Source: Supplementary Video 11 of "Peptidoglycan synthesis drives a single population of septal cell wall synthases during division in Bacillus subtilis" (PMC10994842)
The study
The authors image single molecules of PBP2B, a transpeptidase that helps build the septal cell wall, in live dividing B. subtilis, and compare its behaviour with that of the cytoskeletal protein FtsZ.

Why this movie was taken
It is an example of HaloTag-PBP2B tracks at a single division septum. The cell (strain SH147: HaloTag-PBP2B, GFP-FtsZ, hag deleted) stands upright in an agarose micro-hole, so the division ring is viewed end-on in one imaging plane. No antibiotic is mentioned; rich medium, 30 °C, 100 µM IPTG, 0.075% xylose. Grey-scale signal is HaloTag-PBP2B, labelled sparsely with JFX554 dye (250 pM) so that only a fraction of the molecules is visible; GFP-FtsZ and the cell outline are not shown. Single panel, 561 nm ring-HiLO illumination, 500 ms exposure, one frame per second, 149 frames; printed clock 00:00 to 02:28 (min:s). Scale bar 1 µm.

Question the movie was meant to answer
How do the position and brightness of labelled PBP2B spots at the septum behave over time, and what might this say about how many labelled molecules a spot contains?

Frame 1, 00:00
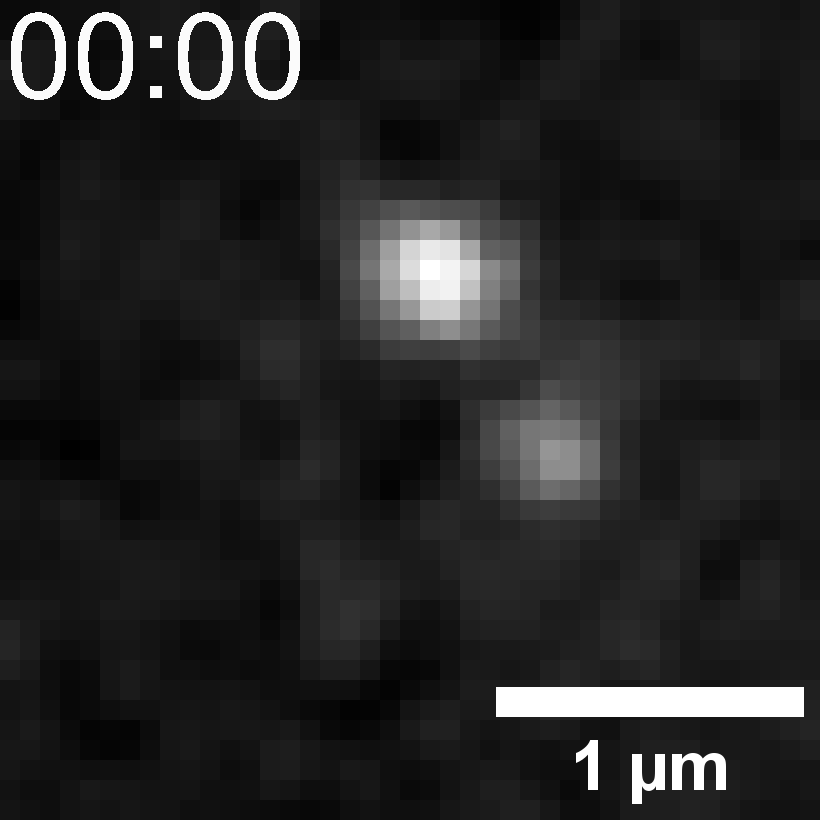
Inside this upright Bacillus subtilis cell, the divisome is building a cross-wall inward from the cell's circumference. PBP2B is a membrane-anchored transpeptidase whose catalytic domain lies outside the membrane, where it crosslinks peptidoglycan strands. From other work, it acts with the glycosyltransferase FtsW, while FtsZ filaments treadmill around the inner face of the membrane and organise the division site. Whether a PBP2B molecule moves with FtsZ, moves with ongoing synthesis, or stays put is what tracks like these can test.

Two HaloTag-PBP2B spots are present now, about 0.7 µm apart, which fits two places on one septal ring, although the ring itself is not shown. Each held its position well enough to form a compact spot during the 500 ms exposure, so these molecules are probably bound in synthesis complexes; freely diffusing PBP2B would smear into the background. Most PBP2B is unlabelled, so the dark stretches of ring need not be empty.

One spot is roughly twice as bright as the other. It may hold two or more labelled molecules closer together than the microscope can resolve, but uneven focus or illumination could also contribute. Stepwise bleaching would help count dyes, and a single frame says nothing yet about motion.

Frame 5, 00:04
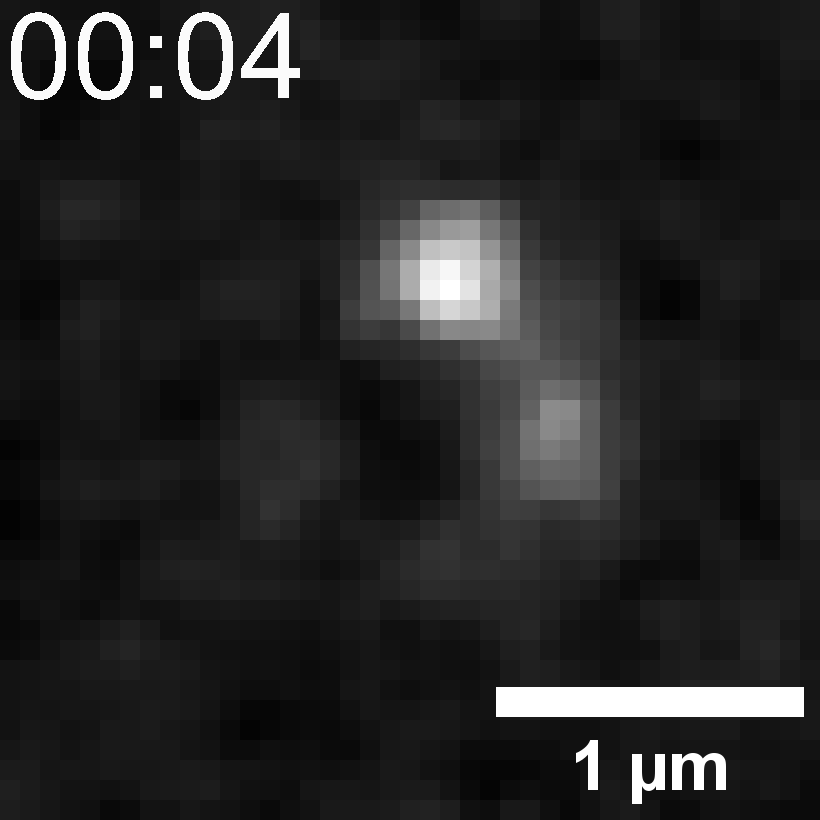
Both labelled PBP2B spots stay bound at the septum and are already creeping toward each other. Over 4 s neither has jumped away or disappeared, which supports molecules held in complexes rather than diffusing along the membrane. The brighter spot has moved about 55 nm, and the dimmer one about 60 nm the other way, becoming elongated in that direction, along the septal edge.

Both paces are near 14 nm/s. In *E. coli*, the equivalent septal synthases move at about 9 nm/s when making wall and at about 30 nm/s when coupled to FtsZ (PMC9525312), so a slow, synthesis-linked movement is the better match. The brighter spot's advance is steady from frame to frame, but the dimmer one is noisier and 4 s is short, so a bound, stationary PBP2B is not yet excluded for it.

The brighter spot dips slightly and recovers, with no lasting downward step, so no bleaching event yet reveals its dye number. Faint signal now bridges the two spots; it could be overlapping blur, or briefly passing PBP2B molecules.

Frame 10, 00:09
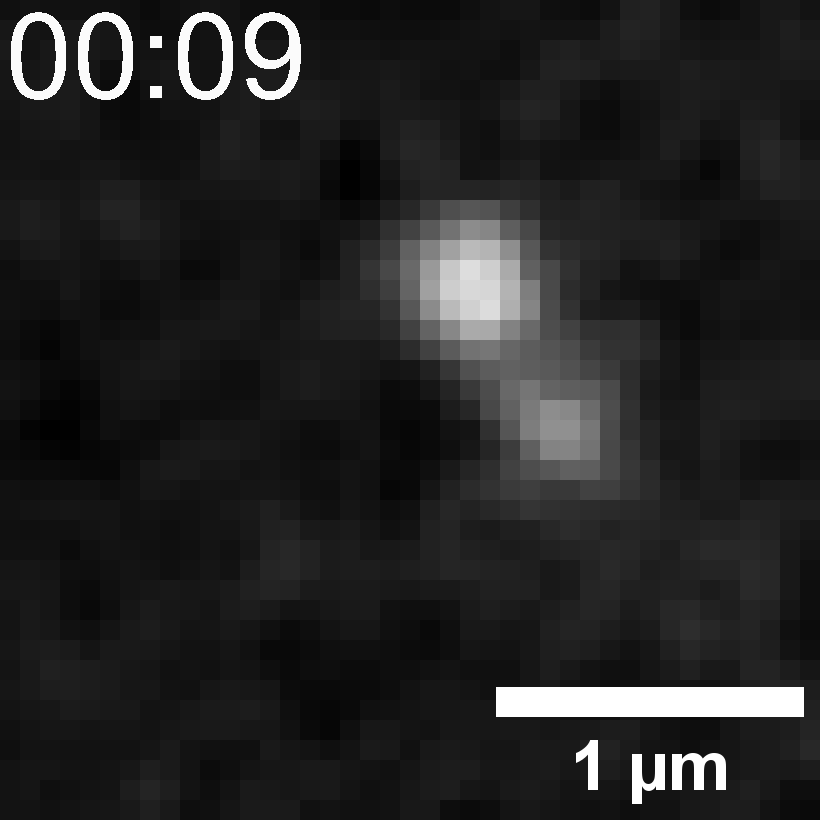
Both labelled PBP2B spots are travelling along the septum toward each other, as expected for separate complexes working in opposite directions. Over 5 s the brighter spot advances about 70 nm, near 13 nm/s, in small increments with little jitter. The dimmer spot shifts about 35 nm the other way, more slowly, but in the same direction as its earlier 60 nm, so it is advancing rather than held in place. Opposed movements also make drift of the whole cell unlikely.

These paces fit PBP2B carried by complexes inserting new peptidoglycan. Nine seconds is still short for proving processive motion or excluding coupling to FtsZ, and the dimmer complex's slower stretch could be a brief wait for substrate or a partner, or just noise.

The brighter spot is slightly dimmer in the last two seconds, but no more than in its earlier dips, so this is not a clear bleaching step. If it holds several dyes, they have stayed together as it moved.

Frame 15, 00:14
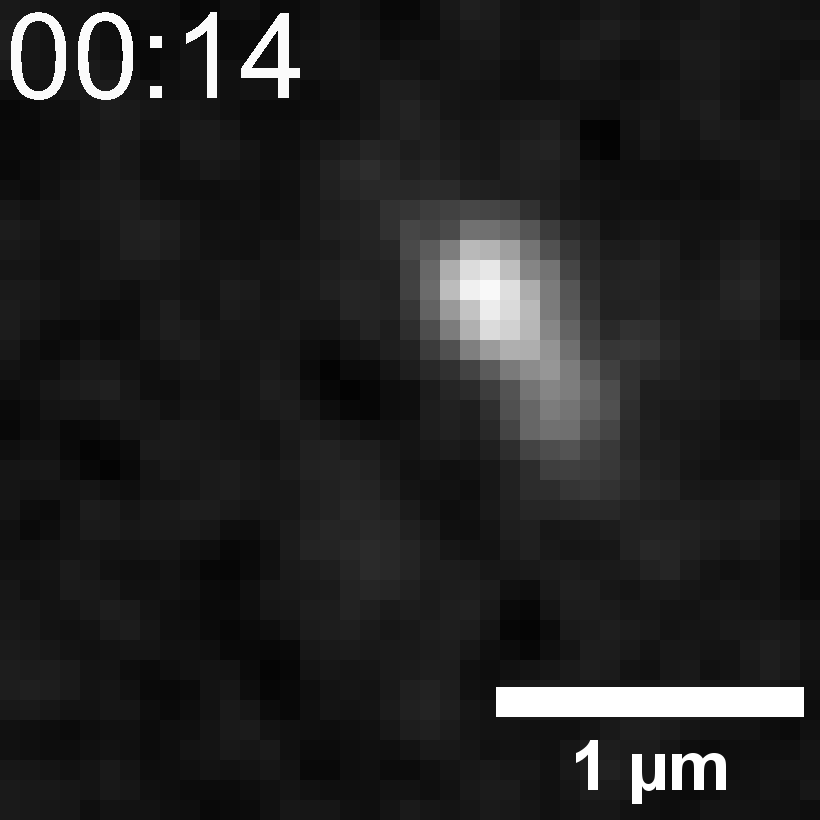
The two PBP2B spots keep converging along the septum, their separation falling from about 0.53 to 0.40 µm. The brighter spot advances roughly 50 nm in 5 s. The dimmer spot shifts about 90 nm toward it, mostly before clock 00:12, then slows. Opposed movements cannot come from simple drift of the cell. They fit two synthesis complexes travelling in opposite directions around the ring, as PBP2B is known to do, although FtsZ filaments can also treadmill either way. Overlapping glow can pull two centres inward, but the dimmer spot still advances when both spots are fitted together, and it has now covered close to 0.2 µm since the start, near 13 nm/s, so most of its movement is real.

The brighter spot strengthens around 00:11–00:13, then eases slightly. Dye flicker or better focus could explain this modest rise; it does not show another labelled PBP2B arriving. Neither spot shows a clear, lasting drop, so their dye numbers remain unresolved.

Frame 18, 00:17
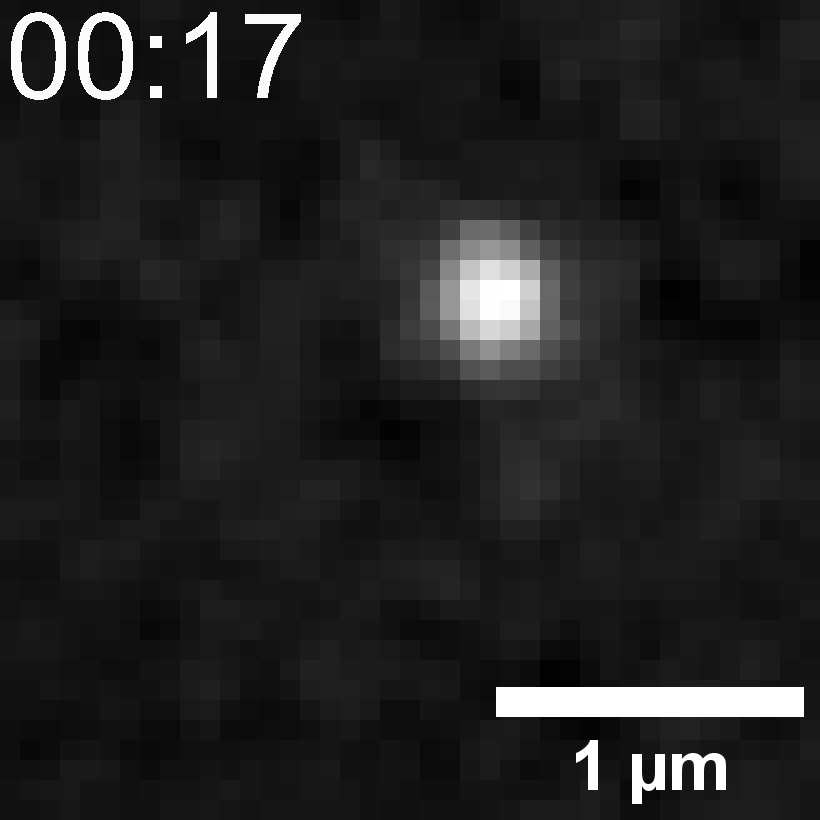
The septum loses one of its two visible PBP2B spots, while the brighter one stays bound. The dimmer spot persists through clock 00:15, leaves only a weak remnant in place at 00:16 and is gone at 00:17. A single JFX554 dye bleaching partway through the 00:16 exposure would look like this, so that spot probably held one labelled molecule. Unbinding followed by fast diffusion, or a long dark blink, would look similar. Merging is unlikely: the remnant did not approach its neighbour, and crossing about 0.4 µm in 2 s would far exceed known PBP2B speeds.

The brighter spot is now compact and round, about 40 nm further along its earlier path. It keeps its advanced position without its neighbour's glow, which suggests that its slow movement was real. If the lost spot was one dye, the survivor's roughly twofold brightness hints at two, but it has shown no lasting downward step that would confirm this.

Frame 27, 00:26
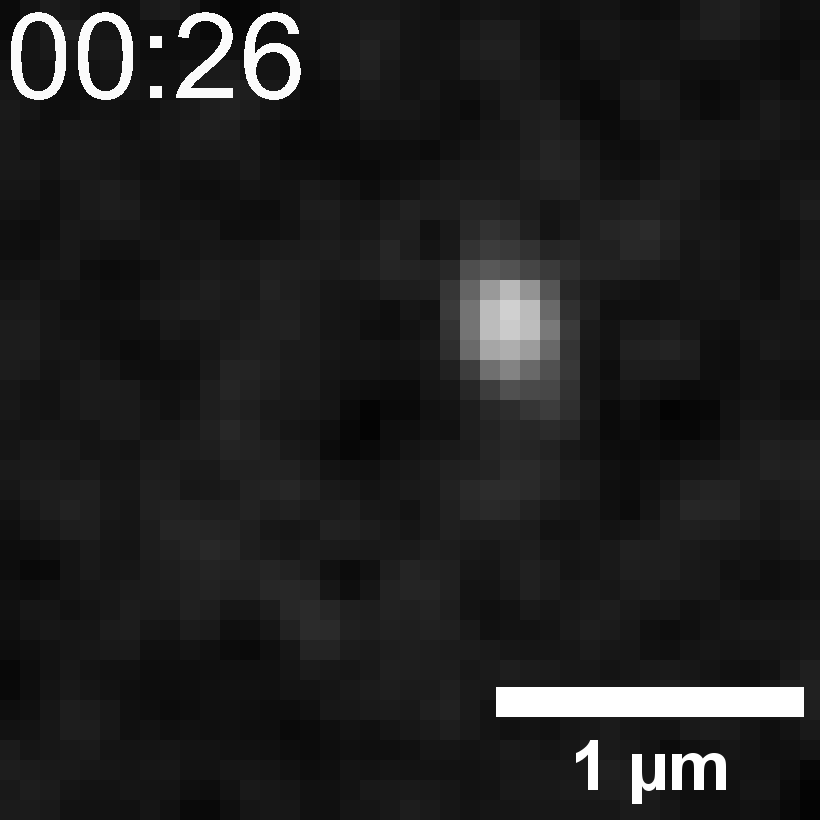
The surviving PBP2B spot keeps travelling along the septum in the same direction, as expected for PBP2B carried by a complex inserting new peptidoglycan. It advances about 90 nm in 9 s, roughly 10 nm/s, in gradual steps with no reversal larger than the jitter. In other work on *B. subtilis*, FtsZ treadmills at a median near 27 nm/s in condensed rings (PMC8079713), so the pace favours synthesis-driven motion over FtsZ tracking, although FtsZ is not shown here and some FtsZ filaments are slower. With its neighbour gone there is no reference in view, so slow drift of the cell could contribute.

The spot weakens at clock 00:20 but recovers by 00:22, so that was flicker or a brief change in focus. At 00:26 it is again dimmer and also narrower, which could be one of two dyes bleaching. It could equally be another dip, and only a sustained lower level would show a lost dye. A faint tail ahead of the spot comes and goes, perhaps from passing PBP2B molecules.

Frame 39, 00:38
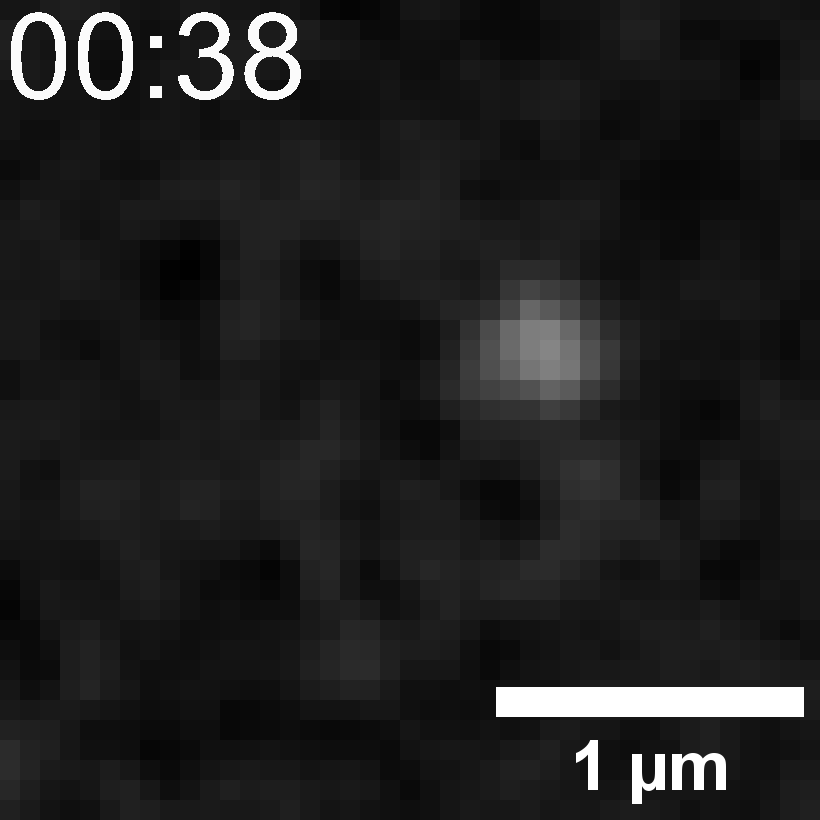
The PBP2B spot has probably lost one of its two labelled molecules' signals, while what remains keeps travelling along the septum. Its brightness was steady until 00:25, is partway down at 00:26, and by clock 00:28 has fallen to just under half the earlier level, where it stays for the next 10 s, the first sustained drop so far. That new level also matches the neighbour that vanished at 00:17, so both probably show the brightness of one dye. Defocus alone does not explain it, because the spot is compact again at 00:30 and 00:36 but no brighter. One of two JFX554 dyes bleaching fits best; one labelled PBP2B leaving, a long dark blink or weaker illumination remain possible.

The spot's centre does not jump at the drop, so any two molecules sat within a few tens of nanometres of each other and had travelled together. With labelling this sparse, such a pair could be chance, or could hint at unlabelled PBP2B clustered there too.

The spot then advances about 130 nm over the 12 s, roughly 11 nm/s in the same direction as before, so the remaining PBP2B is probably still in an active synthesis complex.

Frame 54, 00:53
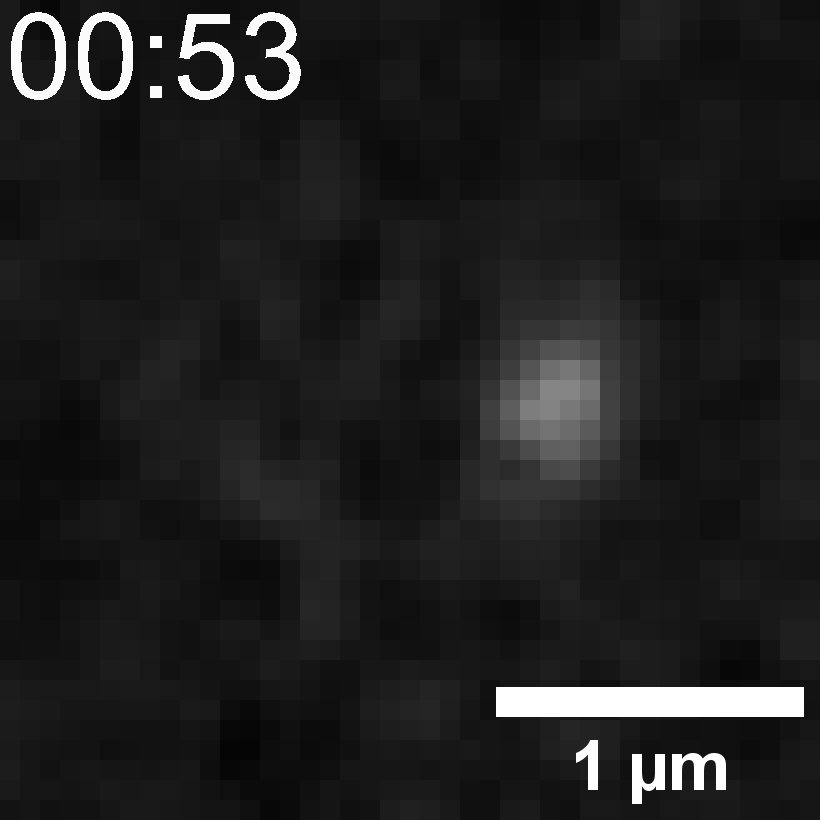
The labelled PBP2B keeps travelling along the septum at an even pace, covering roughly 170 nm in 15 s, or 10–12 nm/s. Its small hesitations are no larger than the jitter, so no stall in synthesis can be claimed. The similar speed since the start, with no sustained reversal, fits one complex inserting peptidoglycan without letting go of its PBP2B. The path now adds up to about 0.6 µm and curves like the edge of a ring, probably too far for drift of a cell confined in a micro-hole, which weakens that alternative.

The spot's brightness stays near its 00:38 level, with no recovery and no second step. The lower level has now lasted about 25 s, so a brief blink or focus change becomes less likely, and the earlier drop was probably one of two dyes bleaching. One remaining labelled molecule is the simplest reading; a final one-step loss to background would support it.

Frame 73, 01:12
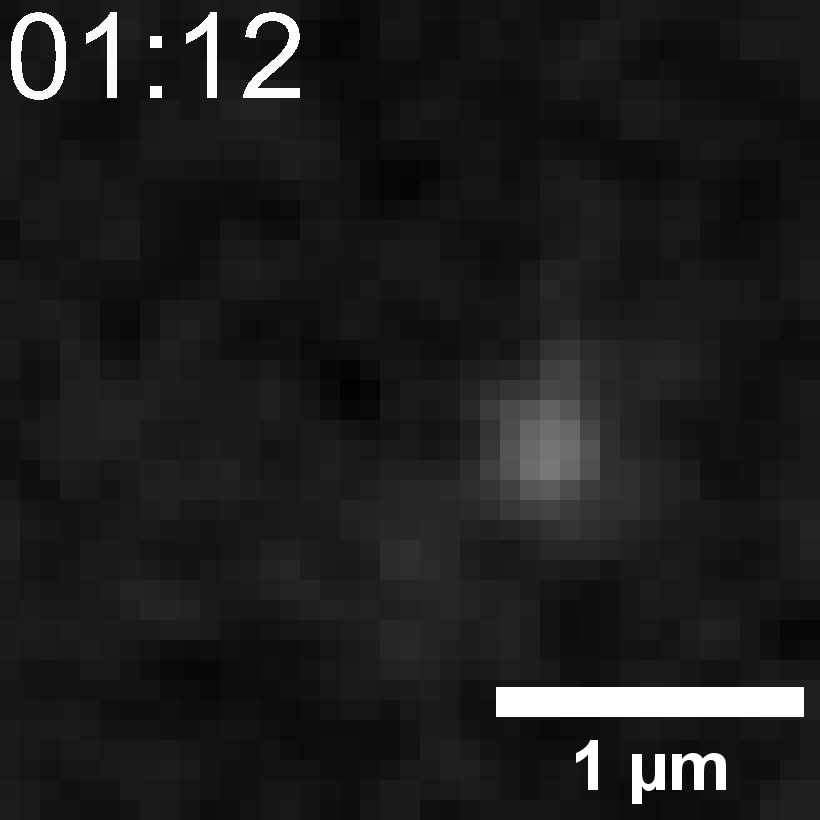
The synthesis complex carrying the labelled PBP2B keeps moving along the septum, then seems to pause. PBP2B advances about 135 nm from clock 00:53 to 01:06, roughly 10 nm/s and close to its earlier pace, then shifts by little more than jitter through 01:12. At the earlier speed it should have covered another 60 nm or so, making this the most convincing hold so far, though 6 s is still short. The complex may be waiting for lipid II or have reached an obstacle, or PBP2B may have stopped synthesising while still bound. Release into the membrane is unlikely, because the spot stays compact.

Brightness fluctuates around the post-drop level and is slightly lower at 01:12, too briefly to count as a second bleaching step. One remaining labelled molecule is still the simplest reading. A faint patch ahead of the spot at 00:59 is gone by 01:02 and could be diffusing PBP2B that failed to bind, or just background.

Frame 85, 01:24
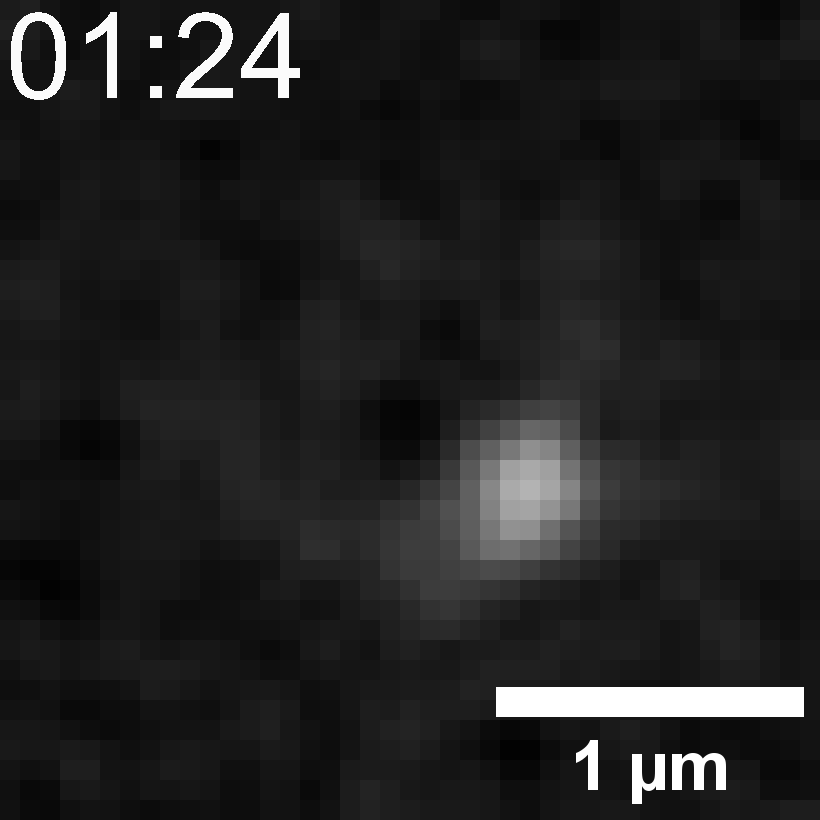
The synthesis complex carrying labelled PBP2B is moving along the septum again after its brief hold. PBP2B advances about 100 nm between clock 01:12 and 01:22, roughly 10 nm/s, with slower progress between 01:14 and 01:20. It resumed in the same overall direction, so the hold at 01:12 was probably a short stall or localisation noise, not a lasting switch to a bound, non-synthesising state. Uneven progress could reflect fluctuating lipid II supply, but a few seconds of jitter would look similar.

The 01:12 dip was flicker, since the spot recovers by 01:16. From 01:23 PBP2B brightens, and at 01:24 total signal on the ring is about twice its earlier level, with a faint lobe extending ahead along the path. The spot's centre also shifts forward in these two seconds, which may come from mixed light rather than travel. A second labelled PBP2B arriving nearby best explains all three changes, though dye flicker or better focus could mimic part of them. If the higher level lasts, the septum has gained a visible molecule.

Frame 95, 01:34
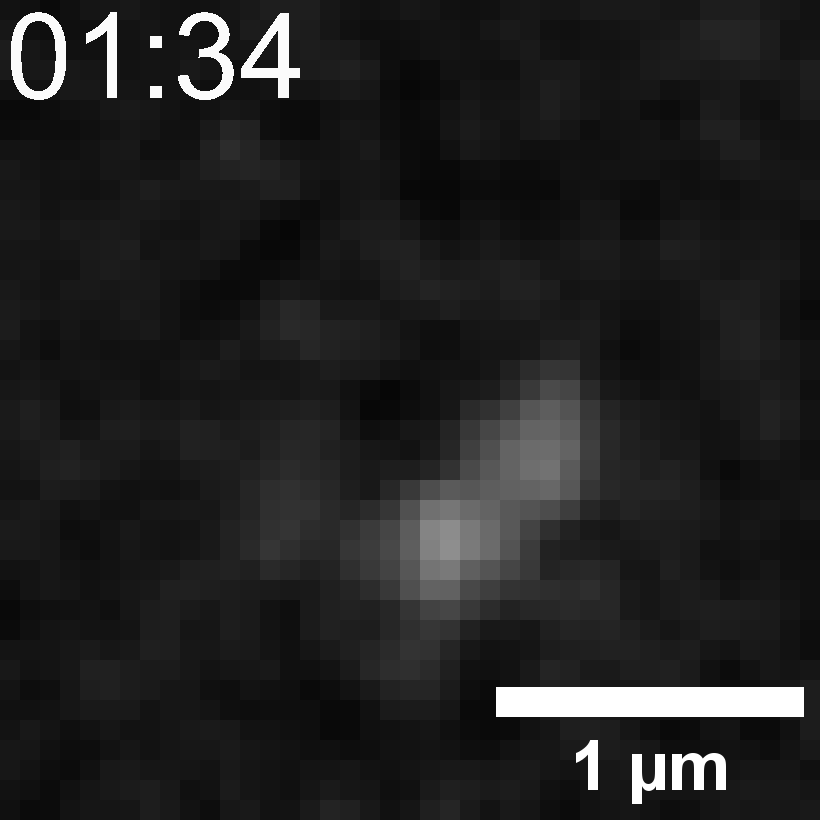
A second labelled PBP2B has joined the septum beside the first, and the two now travel apart, probably in separate synthesis complexes. PBP2B is already elongated at clock 01:25 and shows two lobes by 01:27. The spots are about 0.27 µm apart when first separable and 0.43 µm by 01:34. They move outward by roughly 80 and 50 nm after 01:27, about 12 and 7 nm/s, paces that fit peptidoglycan synthesis; whole-cell drift cannot separate them.

Together they carry about twice the signal seen before 01:23, each matching the earlier single spot, so one labelled molecule in each is the simplest reading. The rear spot lies where the original was at 01:22, while the front one lies some 0.3 µm ahead, too far for the original to have reached at its earlier pace. The front PBP2B is therefore probably the newcomer, bound from the membrane, and the original has probably reversed direction. A dark dye lighting up there, or a fast hop by the original, remains possible.

Neither spot shows a clear bleaching step.

